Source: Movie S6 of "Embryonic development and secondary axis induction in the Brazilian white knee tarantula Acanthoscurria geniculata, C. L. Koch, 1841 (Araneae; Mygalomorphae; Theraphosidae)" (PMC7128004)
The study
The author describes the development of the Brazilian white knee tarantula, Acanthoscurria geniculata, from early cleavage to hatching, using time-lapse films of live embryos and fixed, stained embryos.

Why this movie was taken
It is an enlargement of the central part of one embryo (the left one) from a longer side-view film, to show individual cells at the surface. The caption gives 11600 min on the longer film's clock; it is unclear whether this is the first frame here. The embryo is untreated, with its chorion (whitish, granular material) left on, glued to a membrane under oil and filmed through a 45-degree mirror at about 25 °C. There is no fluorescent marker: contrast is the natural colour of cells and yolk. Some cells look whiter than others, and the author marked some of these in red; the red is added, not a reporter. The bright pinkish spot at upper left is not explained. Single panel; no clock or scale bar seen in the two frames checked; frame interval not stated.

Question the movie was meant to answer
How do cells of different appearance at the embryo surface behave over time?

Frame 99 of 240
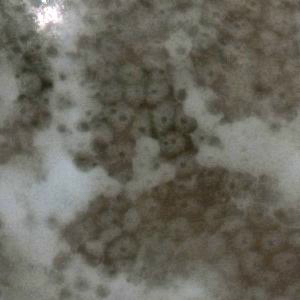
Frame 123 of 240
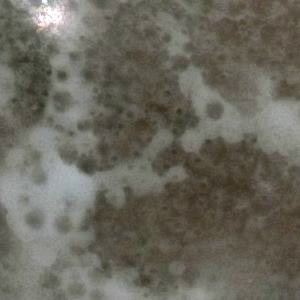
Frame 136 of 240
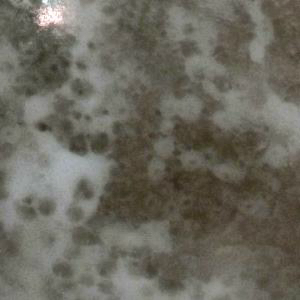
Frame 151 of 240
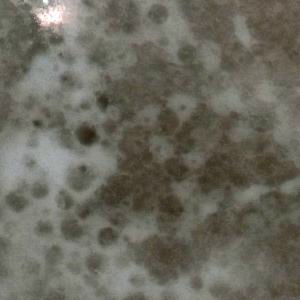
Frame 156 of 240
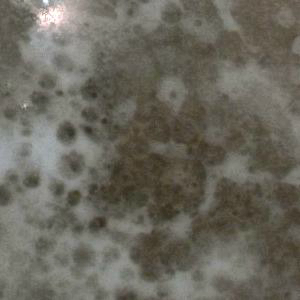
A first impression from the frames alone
A cohesive white cell group loosens into scattered, star-shaped nucleated cells. The frames show a white arm and hump become a branched band with faint, regularly spaced dots (117-123), break into separate pale bodies (130-137), and end as about five dispersed pale cells with a central dark dot and tapering processes (144-151). At the 20 min per frame matched to the longer film, this takes about half a day. It looks like loss of adhesion followed by mesenchyme-like dispersal over yolk. The background does not say what becomes of the white cells. Inference: they could be future yolk-associated cells, wandering blood-type precursors or extra-embryonic cells. Continuity is followed for the group, not cell by cell, so some star-shaped cells may have been unmarked or have come up from below.

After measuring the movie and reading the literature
White tarantula-embryo cells separate and wander at gastrulation
In one tarantula embryo a band of pale surface cells breaks up during gastrulation into single, sometimes spiky cells, at least one of which clearly travels past its neighbours, which adds detail to the author's own remark that these white cells become migratory.

What cannot be tested comes first: the film has no label and no depth, so lineage, adhesion and fate stay open, and my one test of depth had no power.

What is seen is real. Live footage starts at frame 51. Matching to Movie S1 gives 20 min per frame, so frames 107-151 span about 14-15 hours of stage 5, as the cumulus appears and shifts. A white arm and hump become a branched band by 117-125. A pale cell from the right joins at 126-128, so the group is mixed. From 131 single bodies come free, most with one dark central dot, a few angular or tailed. Small pale islands rise from 0-2 before frame 127 to 4-9 after 138.

Movement is less general than it looks. Of five pale cells tracked for 8 frames, one (A) clearly outruns the surface: 61 pixels against a median of 6 and a maximum of 57 for 44 reliable surface patches, and it traces back into the band. A second (B) moves 45 pixels but fails reverse tracking, so it rests on the forward track and the eye. A third lies within the control range, and two move with the surface. So I claim active migration for at least one cell, probably two, and not for the whole group.

In Movie S9 (right) one pale body resolves into two angular cells with dark centres. In S1 (right) no clear star cells were found and several white patches stay compact. That is one of two independent embryos that could be judged.

The interpretation is partly supported. Separation is shown; loss of adhesion is not measured. "Over yolk" is doubtful, because the brown area is a field of dot-bearing cells. Ingressing endoderm or yolk cells are my best guess; the paper's scattered fascin-positive cells fit, but no result links them to whiteness. Blood precursors have no support.

The source paper already says that the white cells become migratory at stage 5, and made this movie to show it. Figs 2, 3 and 4 show white spots and scattered fascin cells, but not this break-up. A 2015 paper lists single-cell ingression, seen as opaque spots, in several mygalomorph spiders, and a 2022 review leaves yolk-cell fate open. What remains new is descriptive detail from one band, so I score it low.

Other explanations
1. Drift, focus change or focus-stack projection only: about 7%. For: whole-tissue flow, and 3 of 5 cells move within control range. Against: A exceeds all passing controls and neighbouring dots stay sharp.
2. Star cells come from below or from other cells while the band sinks: about 25% for the set as a whole. For: only A is traced back to the band, B is not; a right-hand cell joins at 126-128; pale cells come and go after 150. Against: A's backward trace and bodies seen leaving the band by eye.
3. Passive spreading or stretching between yolk spheres: about 12%. For: dark spheres pierce nearby white patches in S6, S1 and S9. Against: A's compact, directed travel.
4. Division scatter as sole cause: about 8%. For: bodies get smaller and pairs appear. Against: division alone does not give A's 61 px.
5. Blood-cell precursors: under 10%. For: star shape. Against: no marker and very early stage.
6. Cumulus cells: about 3%. Against: the cumulus is far away and still compact at S1 681-689.
Rivals can act together, so these do not sum to one.

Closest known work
Nearest: PMC7128004 (opened; the source). Same cells and film, and the same statement that they become migratory at stage 5. Left as new: only the detail that the band breaks into single, dotted, sometimes star-shaped cells, with one cell measured to outrun the surface.

PMC4618530 (opened): from earlier literature, lists ingression of scattered single cells, seen as small opaque spots, in Mesothelae, Mygalomorphae and Torania; tracks extra-blastoporal ingression in Latrodectus and Cheiracanthium. Same kind of event; differs in species, in timing (before the blastopore forms), and in having sections and dye labels.

PMC9535882 (opened): Parasteatoda endoderm enters from the centre and the periphery of the germ disc, shown with markers. A candidate identity only.

PMC9574639 (opened): review; fate of yolk cells (vitellophages) in spiders unknown.

PMC4982120 and PMC11083766: seen in searches, not opened.

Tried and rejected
Texture test of whether A passed under the surface layer: path correlations 0.27-0.54, controls often no better than null windows, so no power. Dot density as a sign of an overlying layer: about 1-4 per 1000 px in pale, 6-10 in brown, not decisive. Reverse tracking of B failed (10.2 px) and most brown patches also failed it (108 of 499 tries passed). Tracing B to the band failed. Island counts are unsteady where the band touches large patches. S7 and S8 too coarse.

